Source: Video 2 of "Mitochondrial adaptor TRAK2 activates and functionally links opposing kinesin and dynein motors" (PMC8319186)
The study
The authors express tagged motor and adaptor proteins in COS-7 cells, lyse the cells, and film single fluorescent particles on microtubules in a flow chamber by TIRF microscopy. They ask how the mitochondrial adaptor TRAK2 affects the microtubule motors kinesin-1 and dynein.

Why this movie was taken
It is the condition in which the kinesin-1 motor KIF5C is expressed alone, without added TRAK2, for comparison with lysate from cells co-expressing HA-TRAK2. No living cell is in view. Red: full-length mouse Myc-KIF5C-Halo labelled with TMR. Cyan: fluorescently labelled dynamic microtubules, grown from stabilised seeds attached to the coverslip, with free tubulin and ATP present, at 37 °C. Single merged panel. The clock shows minutes:seconds, from 00:00 to 00:39. According to the methods, the motor channel was taken at 4 frames per second and the microtubule channel once every 10 s. Scale bar 5 µm. Microtubule ends are not labelled as plus or minus.

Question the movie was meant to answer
When KIF5C is expressed without added TRAK2, how do its particles behave at the microtubules, and does any move along them, how often and how far?

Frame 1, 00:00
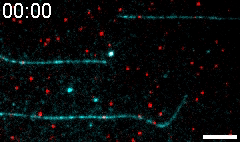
Kinesin-1 is being tested here outside the cell, as single molecules or small complexes of KIF5C meeting microtubules. KIF5C heavy chains pair through a long coiled-coil stalk. When active, the two motor heads step toward the microtubule plus end, each step using one ATP. Other work shows that full-length kinesin-1 spends much of its time folded, its tail holding the heads in check, until cargo or an adaptor such as TRAK relieves the inhibition. With no TRAK2 added, this movie asks how much the motor can do largely by itself, although COS-7 lysate may still supply endogenous light chains or adaptors.

Three microtubules provide tracks, one ending in a sharply bent, thin stretch that is probably flexible lattice grown beyond its anchorage. The TMR-labelled KIF5C is plentiful, yet only a handful of particles coincide with a microtubule. Most lie away from any track, probably stuck nonspecifically to the glass, since TIRF would blur freely diffusing motor. Chance overlap could explain some of the particles on tracks. The scarcity fits a mostly autoinhibited motor, but one frame cannot separate stepping from static binding, and the unmarked polarity hides which way a run should go.

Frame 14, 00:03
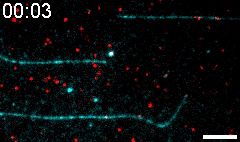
KIF5C walks within the first two seconds, even without added TRAK2. A particle lands on the middle microtubule just inside its free end at about 00:00 and moves steadily away from that end, covering about 1.9 µm in 1.75 s before it is lost by 00:02. It advances nearly every frame, without reversal, at about 1.1 µm/s, the speed expected of kinesin-1. Diffusion would wander, and successive landings would not give such an ordered series, so ATP-driven stepping is much the best explanation. The free end of this track is then probably its minus end. The walker is no brighter than many particles around it, so a large aggregate is not needed.

Most other motors do not walk. On the bent microtubule two particles stay bound throughout, one fixed and one creeping less than half a micrometre toward the bend, while a contact in the bend is gone within a second. Particles elsewhere on the upper two tracks disappear, and new signal appears far along the upper one and at the bent tip.

More than half of the off-track particles keep their places over these three seconds, as expected for motor stuck to the glass, while the rest come and go. Brief binding with little travel fits mostly autoinhibited motor, with a small fraction active.

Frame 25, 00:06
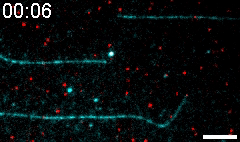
KIF5C continues to bind and let go without travelling: none of its particles makes a recognisable run during these three seconds, so the early walker has no immediate successor. On the bent microtubule, the two long-lived particles stay bound and then drop out, the first by about 00:04 and the second by 00:06. A particle at the tip stays put throughout. On the upper microtubule, one particle persists for most of the interval before vanishing, while its neighbour fades and reappears at the same place. Fresh signal on the rising limb of the bend and at a few other sites looks like new landings, since no particle can be followed into those positions.

Dwells of several seconds would allow an active kinesin-1 to cover micrometres, so these motors are attached but not stepping at a normal rate. The first of the two on the bent track has crept only about 0.6 µm in four seconds since the movie began, far slower than the walker. They may be autoinhibited, damaged or held by weak tail contacts. Because spots off the tracks also flicker in place, TMR blinking or bleaching may mimic some detachments. The walker shows that ATP and the lattice support stepping, so the difference probably lies in the motors.

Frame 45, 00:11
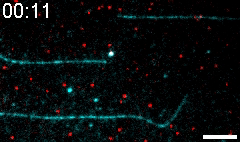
KIF5C makes no processive run in these five seconds: its particles land, linger or leave, but none can be followed along a microtubule. The clearest bound motor is the one at the free tip of the bent microtubule. It keeps its place until about 00:10 and is gone by 00:11, a dwell of several seconds with no travel. If that tip is a plus end, a motor there would have no track left to walk, but no particle was seen arriving along the lattice, so direct end binding is more likely.

On the upper microtubule, signal returns near the same site and becomes a small cluster by 00:11, suggesting repeated landings or blinking TMR rather than stepping. Particles beside the rising limb lie largely off the lattice, and the apparent jump between two sites there is better explained by separate arrivals.

The middle microtubule carries only fleeting contacts, some as bright as the earlier walker but each gone within a quarter second, while binding to the glass continues. That pattern is consistent with plentiful but mostly autoinhibited kinesin.

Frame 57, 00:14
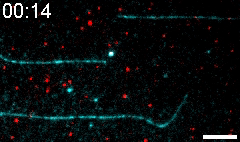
KIF5C makes another short, unproductive encounter in this interval. At about 00:12 its signal appears on the middle microtubule beside the bright segment. Around 00:13 it becomes diffuse and spreads to one side of the lattice, and within about half a second it is gone. A stepping motor would move along the track, so this is more likely a weakly held particle or small cluster touching the microtubule and drifting off. Particles that collect nearby afterwards lie clear of the lattice, probably on the glass.

On the upper microtubule, the cluster breaks up and spots appear at new sites. Linking them into one run would need several micrometres per second, well above the roughly 1 µm/s known for kinesin-1, so separate landings are likelier. The particle beside the bend leaves early.

The microtubule image seems refreshed by 00:14, yet the visible free ends have barely moved. The tracks remain available, so their loss does not explain the absence of runs; autoinhibition still fits.

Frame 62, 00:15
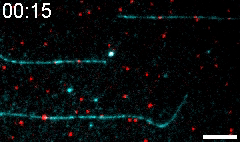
KIF5C now gives a second candidate for stepping, after the early run on the middle microtubule. An unusually bright particle lands abruptly on the bent microtubule, far back from the bend, then shifts about 0.5 µm along the lattice toward the bent end over roughly half a second. It stays on the track, and about 1 µm/s matches the first walker and the speed known for kinesin-1. If it is walking, the bent end should be the plus end. Its brightness suggests several motors together, perhaps a small aggregate or a complex with lysate proteins, which could release autoinhibition or hold on better. Three positions are too few to exclude diffusion or sliding; continued travel in the same direction would be the test.

Elsewhere binding remains brief and static. A particle further back on the same microtubule holds its place for about half a second and disappears, another near the bend shows only momentarily, and one on the middle microtubule lands without moving. The pair beside the bend sits just off the lattice, probably on the glass.

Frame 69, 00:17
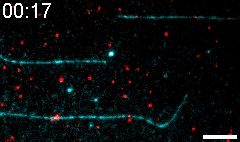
KIF5C now makes a second convincing run. The bright particle on the bent microtubule keeps advancing toward the bent end, covering about 1.7 µm more in about 1.75 s. With the earlier shift, its run is now over 2 µm at about 1 µm/s, the same speed as the first walker and without an obvious reversal. Diffusion would wander back and forth, and separate landings would not give such an ordered series, so ATP-driven stepping is much the best explanation. The bent end is therefore probably the plus end.

The same track also holds a motor that does not walk: a dimmer particle further back stays in place for about a second and then disappears. The lattice and ATP therefore support stepping, and the difference probably lies in each motor's state. This walker carries at least three times the signal of the first one, which suggests several KIF5C molecules, perhaps aggregated or bound to an endogenous lysate partner that relieves autoinhibition. The first walker was of ordinary brightness, so such clustering may help but does not seem to be required. Elsewhere, including on the middle microtubule, contacts remain short and static, so added TRAK2 is not strictly required, but runs without it are rare so far.

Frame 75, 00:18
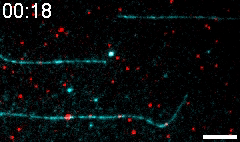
The bright KIF5C particle keeps walking, which strengthens the case for genuine kinesin-1 stepping. It advances another 1.7 µm or so toward the bend in about 1.5 s, in nearly even increments with no pause or reversal, bringing the run to roughly 4 µm at a steady 1.1 µm/s. In other in vitro work, kinesin-1 without its inhibitory tail domain runs a median of about 1.5 µm (PMC7305210), so this length and brightness fit several motors sharing one particle, probably an aggregate or a lysate complex, although a single dimer can occasionally run this far.

Ahead of it on the same track, a dimmer particle lands before the bend, shifts about 0.5 µm in the same direction over roughly 0.75 s, then holds its place. It may have stepped briefly before stalling, but overlap with a neighbour could mimic that shift. Other new arrivals, between the two and on the bend, show no travel, and a contact on the middle microtubule is fleeting. Sustained motility is still confined to this particle and the shorter run on the middle microtubule at the start.

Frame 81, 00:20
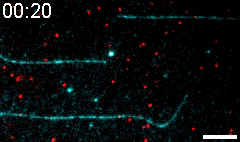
KIF5C's longest run ends here. The bright particle takes one more advance of about 0.3 to 0.4 µm, then is gone from the lattice within a quarter second, after a total run of a little over 4 µm. It still had well over 10 µm of track ahead and the next bound particle lay several micrometres away, so neither the microtubule end nor a roadblock explains the stop. Such a bright particle probably carries several TMR dyes, which are unlikely to bleach together, so detachment is the better explanation. The bright particle that appears off the bent tip is not this walker, because it was present before the walker left.

The dimmer particle before the bend stays in place apart from a brief fade, and another in the bend holds and then disappears. This weakens my suggestion that the dimmer one had stepped. Contacts on the middle microtubule occur at scattered sites, too far apart in time and place for kinesin-1 walking. Without added TRAK2, productive stepping remains exceptional.

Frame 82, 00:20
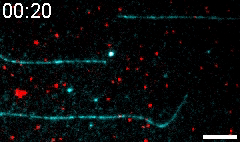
A large assembly of TMR-labelled KIF5C now enters the thin illuminated layer between the middle and bent microtubules, within a quarter second. It is irregular, about 1.5 µm across, and far brighter than the particles previously nearby, so it probably arrived from solution as a clump of motor rather than forming by their merger, although saturation may exaggerate its size. It lies roughly 3 µm from the nearest track, so this is not microtubule-driven transport. It does show that the lysate contains multi-motor aggregates, which makes an aggregate a more plausible identity for the bright walker, without proving it.

On the tracks, KIF5C remains static. Particles on the upper microtubule, beside the middle one and before the bend keep their places, while faint new contacts appear near the far end of the middle microtubule and at the bend. No particle takes over from the walker, so having many motors nearby does not by itself produce runs.

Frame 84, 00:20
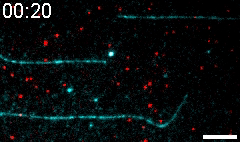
The large KIF5C assembly is gone within a quarter second, leaving one ordinary-sized particle at the edge of its former footprint. Bleaching of so many TMR dyes at once is unlikely, so the clump probably drifted back out of the thin TIRF layer. The remaining particle is not a fragment of it: it held the same place before the clump came, as expected for motor stuck to the glass. The visit was probably a brief pass, and blur from its motion may have enlarged the clump.

On the tracks, KIF5C still does not step. The particle before the bend holds its place and then disappears, by detachment or blinking. Motors far back on the bent microtubule, on the upper one and beside the middle one stay where they were. Signals around the bend appear at successive sites toward the tip, but linking them would need about 4 µm/s, and the last lies off the lattice, so separate arrivals are likelier.

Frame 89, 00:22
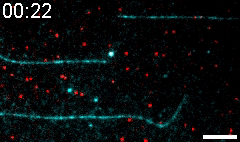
KIF5C goes back to static binding, and nothing in this interval repeats the earlier runs. Far back on the bent microtubule, a motor holds its place for most of another second and then disappears. Before the bend, signal returns within half a second to the site the stationary motor had just left and stays fixed there for about half a second, so that motor probably blinked rather than detached. It is then gone, and signal appears roughly 1 µm nearer the bend within one quarter-second step before vanishing too. Kinesin-1 walking would need over 4 µm/s to link the two, so a fresh landing, or possibly a diffusive hop, is likelier.

On the upper microtubule, a persistent motor stays put while a second signal appears about 1 µm away, so the first has not walked there. The middle microtubule gets one momentary contact, while its longer-lived neighbours sit just off the lattice.

The refreshed microtubules show little net growth, and the thin bent end is only slightly displaced, probably by flexing. The tracks remain, including the one that supported the bright walker, so the lack of runs still points to motors that are mostly inactive, probably through autoinhibition.

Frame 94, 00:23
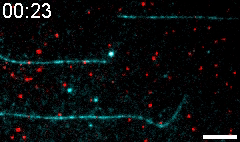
KIF5C keeps landing on all three tracks without walking. On the middle microtubule, two particles appear together near the free end, about 1.2 µm apart. The one nearer the end holds its position for about half a second, while the other is gone within a quarter second. A further contact then appears several micrometres back along the lattice, too far away to be the same motor stepping.

The upper microtubule's long-lived motor stays fixed until it fades at around 00:23, by detachment, blinking or dye loss. On the bent microtubule, a motor in the bend keeps its place apart from one brief fade, probably blinking. Two contacts further back are separated by about 3 µm in half a second, so they are also best read as separate arrivals.

A bright particle also settles beside the middle microtubule, clearly off the lattice, and stays there, probably on the glass. Some brief coincidences with a track may be chance overlaps of this kind, but signal that holds a site on the lattice is probably bound motor. It rarely converts contact into stepping, as expected if most of it is autoinhibited or inactive.

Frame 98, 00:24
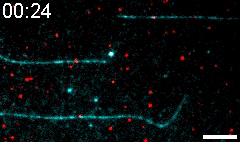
KIF5C still binds without transport, and this second shows motors holding one site on each of the three tracks. On the middle microtubule, a particle near the free end keeps its position for about three-quarters of a second, fading before it is lost. Another contact closer to the end lasts only a moment. The new spot about 1.3 µm back along the lattice would need over 5 µm/s to be the same motor, so it is probably a separate landing.

The motor in the bend and a particle at the edge of the track further back both stay put, then vanish at about 00:24. A later landing about 3 µm away cannot plausibly be the latter walking. A faint motor on the upper microtubule never moves, while another lands about 6 µm away.

A particle off the lattice disappears and returns at the same place, so blinking or rebinding can mimic unbinding, and dwell times are uncertain. The absence of stepping is firmer, and still fits largely autoinhibited or inactive motor.

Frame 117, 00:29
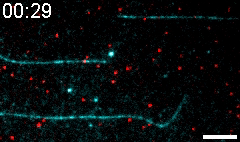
KIF5C makes another convincing run, beginning as this interval opens. The particle that had just landed on the upper microtubule moves toward that track's visible end from 00:24 to 00:26, covering about 2 µm in 1.75 s, then is gone with over 3 µm of track left. It is seen at each quarter second with nearly steady advance, apart from one moment when a second signal overlaps it, which argues against diffusion or separate landings. About 1.1 µm/s matches the two earlier runs. The visible end is therefore probably the plus end. This walker is far dimmer than the one on the bent track and close to the first, so again a large multi-motor aggregate is not necessary. Another bright particle sits at that end from about 00:24 to 00:25, but it lands there directly and leaves before the walker stops.

The faint motor further along the same track stays put. On the middle microtubule, isolated contacts are too scattered to link, and from about 00:28 one motor back from the free end holds its site. Contacts on the bent track are isolated, and the persistent particle before the bend sits at its edge without advancing. Motility is therefore still rare and short, as mostly autoinhibited motor would predict.

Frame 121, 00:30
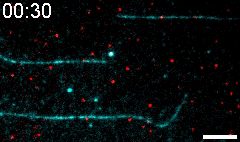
KIF5C returns to static binding, so the short run on the upper microtubule is not followed by another. On the middle microtubule, a motor holds one site for at least half a second and drops out, and faint signal is back at the same place by 00:30. Blinking or rebinding would explain that better than stepping. Active kinesin-1 should have covered at least 0.5 µm in that dwell. Its neighbour just off the lattice also keeps its place, then disappears as signal appears about 1 µm away, probably a separate arrival.

The faint motor on the upper track and the particle at the edge before the bend still do not advance. New contacts at 00:30, one on the upper track, one far back on the bent track and one at the bend, are too recent to show whether those motors can walk.

The microtubule image is refreshed by 00:30, with the visible ends almost unchanged. Track remains available, so motor state, most likely autoinhibition, still best explains the rarity of runs.

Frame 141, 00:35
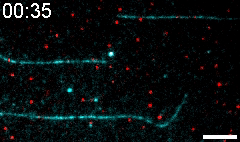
KIF5C again holds fixed sites instead of walking, most clearly on the middle microtubule. One motor signal midway along the track stays at essentially the same position from about 00:30 to 00:34, and another back from the free end recurs at one site over much of the interval. A motor stepping at the 1 µm/s seen earlier would have covered about 4 µm in such dwells. Either site could also reflect repeated rebinding. A third, near the curved part of the track, lands at about 00:32 and by 00:35 has crept only about 0.4 µm away from the free end, the direction in which the first walker moved on this track but several times slower.

The three contacts that had just landed at 00:30 are gone almost immediately, so they give no sign of walking, though a very short run could be missed. On the upper microtubule, the faint motor still does not advance and a second signal holds for about 1.5 s. The particle before the bend also stays at the track's edge.

A larger KIF5C particle beside the middle microtubule at 00:33 is soon lost without moving along it, so even probable multi-motor clusters often fail to engage. Long, nearly static attachment means weak binding alone cannot explain the lack of transport; autoinhibited or damaged motor remains likelier.

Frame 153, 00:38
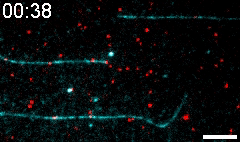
KIF5C ends this interval as it has spent most of the movie, landing often and rarely moving. On the middle microtubule, the motor near the free end keeps its site through all three seconds, varying only in brightness. A walker at 1 µm/s would have moved about 3 µm away from that end, the direction of the first run on this track. A new signal at the end by 00:38 is a separate arrival, since the earlier motor is still in place. Near the curved part, the bound motor continues its slow creep away from the free end. It has covered about 0.8 µm in some six seconds, mostly before 00:36, far slower than a walker and more like a largely inhibited motor slipping, diffusing or taking occasional steps, or like overlapping landings.

On the bent microtubule, successive contacts progress toward the bend, but linking them requires 4 to 6 µm/s, so they are probably independent landings. The upper track's faint motor remains fixed. The refreshed tracks are nearly unchanged.

Across the movie, three runs are convincing, one on each microtubule: about 2 µm on the middle and upper tracks and a little over 4 µm on the bent one. KIF5C can therefore walk without added TRAK2, but rarely does, consistent with largely autoinhibited or inactive motor.

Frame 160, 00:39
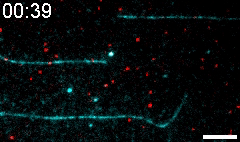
KIF5C finishes the movie without another run. On the middle microtubule, three bound motors (near the curved part, midway along, and back from the free end) keep their sites for these last two seconds or so. The signal of the one nearest the end briefly broadens or doubles, then dims at the same place, as expected for a short-lived neighbour or flickering TMR rather than stepping. The motor that had just appeared at the free end stays there for about half a second, then is lost. Its arrival along the lattice was not seen, so direct landing at the end remains likelier.

Both recent contacts on the bent microtubule vanish within a quarter second without advancing, supporting independent landings. The upper track's faint motor also stays fixed.

KIF5C alone thus reaches tracks often but seldom walks. Autoinhibition is the probable reason, though this movie cannot distinguish it from damaged motor or show what TRAK2 would change.

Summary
Kinesin-1 meets these microtubules often but rarely turns contact into transport. KIF5C pairs into two-headed motors that use ATP to step toward the plus end. In other work, the full-length motor often folds so that its tail inhibits the heads.

At 00:00–00:02 a KIF5C particle of ordinary brightness walks about 1.9 µm along the middle microtubule, away from its free end. Until 00:14 other particles bind briefly or hold one site. An unusually bright particle lands on the bent microtubule at about 00:15 and walks toward the bend. It is lost after a little over 4 µm, with track still ahead. At 00:20 a large KIF5C clump passes briefly near the surface, so the lysate contains multi-motor assemblies. At 00:24–00:26 a third particle walks about 2 µm on the upper microtubule. All three move at about 1.1 µm/s. Thereafter bound motors stay fixed or creep, some for several seconds, through 00:39. The tracks persist and support walking, so motor state, probably autoinhibition, best explains the rarity of runs.

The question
KIF5C without added TRAK2 mostly makes brief or static contacts. New signals appear on the tracks roughly three times as often as on equal strips of glass beside them, so some contacts are chance overlaps. About four fifths are seen in a single frame. Over 39 seconds and roughly 60 µm of visible track, three particles walked, one per microtubule: about 1.9 µm (00:00–00:02), 4.3 µm (00:15–00:19) and 2.0 µm (00:24–00:26). This agrees with the sporadic runs and brief diffusion reported for full-length KIF5B alone (PMC7305210).

The movie largely answers the question: motility occurs, is infrequent and covers a few micrometres. One field and three runs cannot give a reliable frequency or run length. Runs shorter than about 0.5 µm could be missed, and blinking makes dwell times uncertain. On its own it cannot show TRAK2's effect or prove autoinhibition. The companion movie with HA-TRAK2 shows many more moving particles and motor gathered toward one end of each track.

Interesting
1. The three walkers share one speed, but the brightest ran twice as far. Several motors sharing a particle would prolong attachment without speeding stepping, or chance may explain the difference. The two dimmer walkers show that a large cluster is not required. High confidence in the runs, low in the link to brightness. Test by counting TMR bleaching steps against run length, clearing aggregates, and depleting endogenous light chains or TRAKs.

2. Some motors appear bound at one site for seconds, and faint signal recurs at one upper-track site from 00:00 to 00:39. Two others creep 0.6 to 0.8 µm over several seconds, in the direction the walker took on the same track. Damaged heads, tail binding, slow stepping, diffusion or repeated landing could explain this. The lack of normal stepping is fairly certain, the cause is not. Test with tail or motor-head mutants, salt and nucleotide changes, and faster imaging.

3. The free ends hardly grow, although the walkers' directions suggest that the bent tip and the upper track's visible end are plus ends, and the middle track's free end a minus end. The plus ends may be paused, or tubulin may be limiting. Moderate confidence in the polarity, low in the cause, since 39 seconds is short. Test with polarity-marked seeds, longer movies and varied tubulin, with and without lysate.

